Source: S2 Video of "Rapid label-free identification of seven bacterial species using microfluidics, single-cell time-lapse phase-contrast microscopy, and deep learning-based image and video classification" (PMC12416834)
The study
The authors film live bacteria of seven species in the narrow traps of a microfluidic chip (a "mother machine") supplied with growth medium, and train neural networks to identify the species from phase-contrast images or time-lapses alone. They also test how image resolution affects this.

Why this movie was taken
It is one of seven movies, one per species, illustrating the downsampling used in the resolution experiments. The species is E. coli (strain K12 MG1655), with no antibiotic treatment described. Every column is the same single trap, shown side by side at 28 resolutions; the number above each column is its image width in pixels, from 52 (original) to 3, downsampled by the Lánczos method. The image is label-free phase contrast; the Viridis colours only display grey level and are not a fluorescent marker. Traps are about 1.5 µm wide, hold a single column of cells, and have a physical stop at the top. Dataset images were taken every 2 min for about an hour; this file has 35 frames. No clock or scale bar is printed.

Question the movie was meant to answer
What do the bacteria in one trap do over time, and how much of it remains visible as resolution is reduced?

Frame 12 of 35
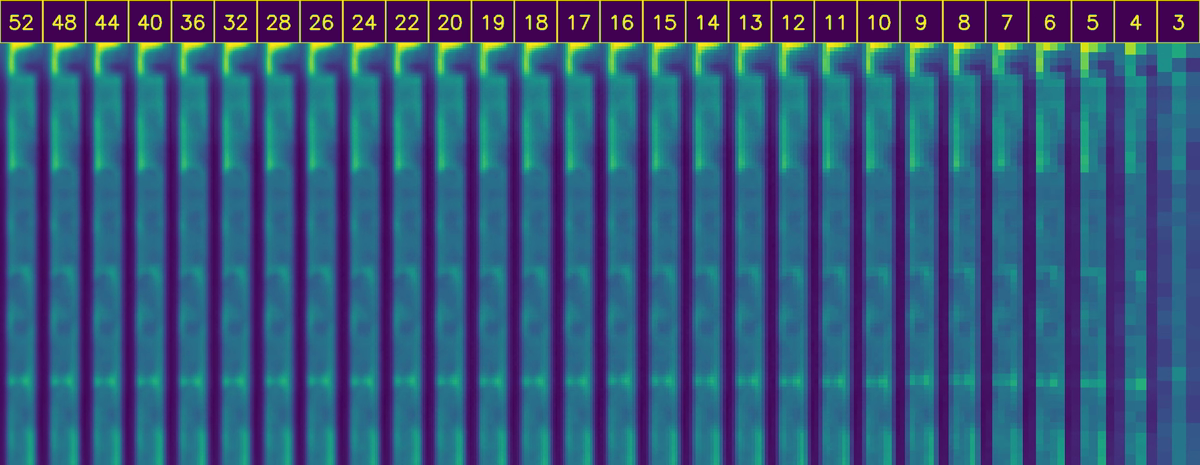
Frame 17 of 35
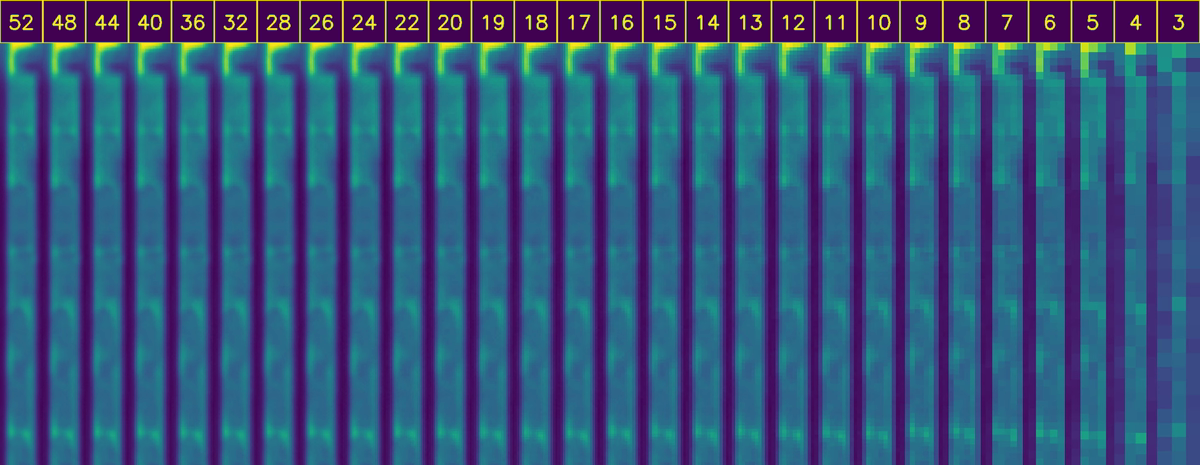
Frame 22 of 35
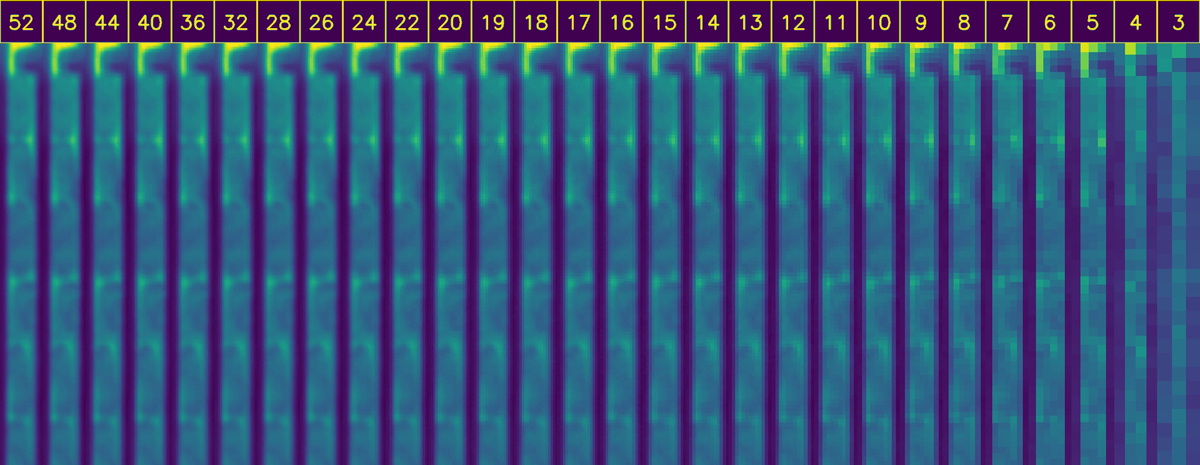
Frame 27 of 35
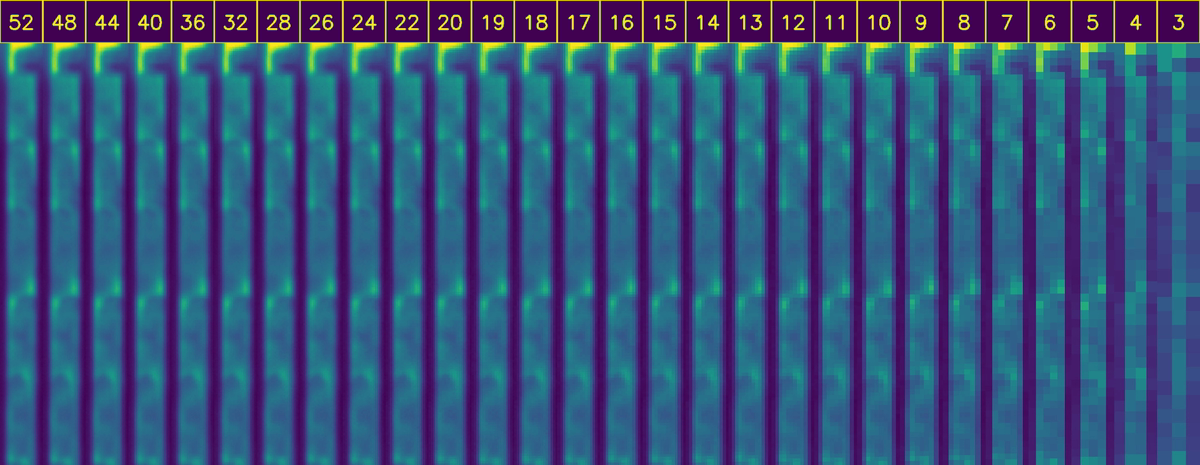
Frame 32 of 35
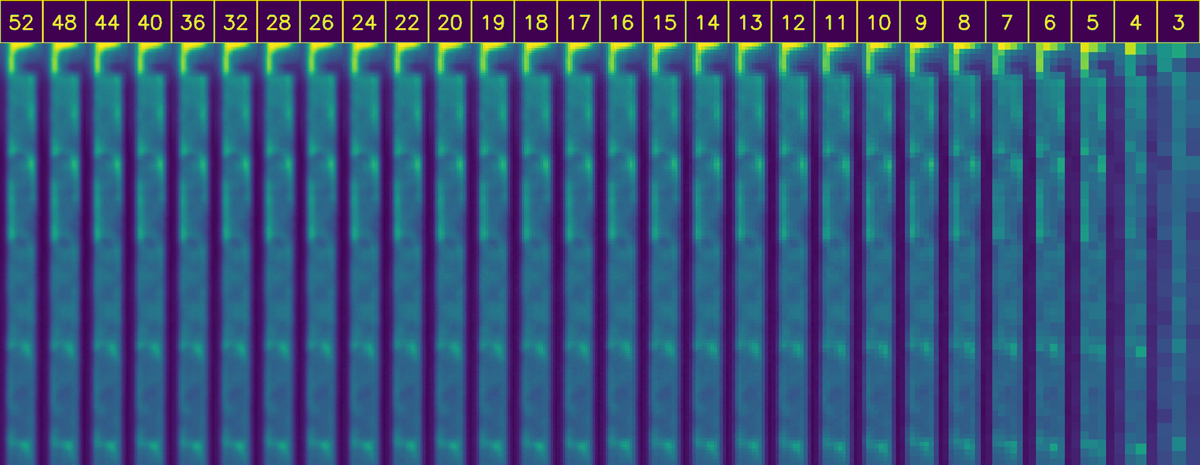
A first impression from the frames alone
The file steps inward while two division sites tilt in the same interval, which suggests an inward axial push rather than only a local slip. Seen: between frames 22 and 23 the first cell's outer junction and the second cell's mid-cell band move toward the stop, while the stop stays put. The first cell's single wedge becomes two staggered pockets, and the second cell's band becomes more oblique in the same interval. Outward movement has resumed by frame 24. Established: growth in a dead-end trap pushes outward only, and separate cells cannot pull one another unless something joins them. Inference: slipping sisters alone do not explain why unattached neighbours follow inward. Something must drive them, such as pressure or contact at the trap mouth, suction as medium redistributes in a nearly sealed trap, or release of stored compression. A brief inward push could have caused the slip, with the two weakest points of the file, its nearly finished septa, giving way together. The earlier notes treated the slip as the cause and the inward movement as the result.

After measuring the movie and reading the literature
Bacterial file steps inward as one block
In one trap, once in 34 intervals, the innermost bacterium's stretch of the file suddenly became about half a micrometre shorter as its two daughters came to lie staggered, and all the cells beyond moved inward together; a steady flow of medium towards the stop is a likely but unmeasured cause.

What caused this movement cannot be settled here: images come every 2 min, flow was not recorded, and the trap mouth is out of view. What follows rests on one E. coli event in one trap, the only inward interval of 34.

The event is real. Between frames 22 and 23 the cells beyond the first move inward by up to 9 px while the stop moves 0.01 px. Less ordinary growth, every position from y=160 to 390 is displaced by -12.2 +/- 0.7 px, with almost no gradient, and growth within the interval is normal. The length was thus lost nearer the stop, within the first cell, and the rest moved as a block. In the same interval the first cell's two pockets go from level to 15 px apart, as expected if its daughters slip into overlap. The exact site is less sure: the inner daughter's texture also shifts 3-5 px, in a poor match.

The claimed partner does not hold. The second band was tilted from frame 17, gains 2.1 px in the interval, and gains most in 24-25, when the file is moving outward. The halves of that cell step equally. Two septa did not give way together.

The first reader rightly asked what drives unattached neighbours, but assumed a dead-end trap. The paper says the stop lets fluids pass under 100 mbar; the dataset's source describes flow round the cells and a back-channel pressure. A steady load towards the stop would make neighbours follow a slip without a pulse. This is inferred. Detached cells in S9 wander both ways, which does not help it.

Other movies both help and warn. Inward intervals occur in P. aeruginosa and P. mirabilis, not in K. pneumoniae, and in 9 of 18 attached S9 files, never in more than 2 of 19 traps together. That speaks against chip-wide pulses, but S9 is another position. The P. aeruginosa step lies near a junction of already staggered cells, and P. mirabilis shortens at two levels in one interval, which a push could explain. So a general rule that parting septa cause such steps is not supported; a push or stored compression stays possible.

The paper does not describe the event in what I read; the figures opened, including those on downsampling, plot no displacement. Sister sliding on agar and pressure release in channels are known. What is left is a small, measured new case. Second-scale imaging with the through-flow on and off would decide: without steady load, neighbours should not follow the slip.

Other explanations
1. Transient inward push, 0.17 (raised). For: it cannot be told from passive following by displacement alone; P. mirabilis 13-14 shows shortening at two levels in one interval (excess about -3.8 px from y=75 and -8 to -9 px beyond y=195), the kind of joint event a push predicts; the second E. coli band does gain 2.1 px of tilt in the interval. Against, in E. coli: no shortening at the second site, tilt mainly later. S9 steps are not shared between traps, but S9 is another position, so a push into this one trap is open. 
2. Stored compression released when the first cell yields, without flow, 0.12. For: pressure build-up and sudden release is published for channels. Against: excess does not fall off with distance (0.31 px per 100 px); a file compressed beyond the view could still do it. 
3. Pole adhesion or suction, 0.05. The trap is not sealed at the stop; adhesion was not testable. 
4. Drift, registration or splice, 0.01. Stop fixed, frame difference ordinary (4.42; range 2.09-5.67).

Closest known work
Nearest opened: PMC2818839 (passages): E. coli daughters slide side by side after first fission on agar (95.2% of 83) and not in liquid. Same: sister slip after separation. Different: no trap, file or following neighbours. PMC5938360 (passages): files in dead-end channels build up pressure, tilt, deform and suddenly release; notes that the Baltekin design diverts flow past cells. Same: file mechanics and sudden release. Different: cells are released from the channel, not settled inward. PMC9584937 (passages): source of the chip and data, giving constriction, flow round cells and pressures; no such event in passages read. Baltekin et al. 2017 (PMC5576829) was only seen cited, not opened. Seven searches gave no report of the inward step. Left as new: only the measured block step in a flow-through trap, one E. coli event.

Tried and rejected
Drift: none beyond 0.19 px at the stop. Second shortening site in E. coli: none. Decay with distance: near zero. Shared timing across S9 traps: not found, but S9 is coarse and irregular files match poorly. Reverse outward step in frames 27-29: matching fails beyond the second band (correlation 0.31-0.54), not claimed. P. aeruginosa 3-4 and 17-18: not inward by the criterion, dropped. My earlier description of P. mirabilis as spread shortening is corrected to shortening at two levels; one step (20.8) fits better than a line (35.0), and a two-step fit was not run. My earlier claim that the inner daughter stayed near its place is withdrawn.

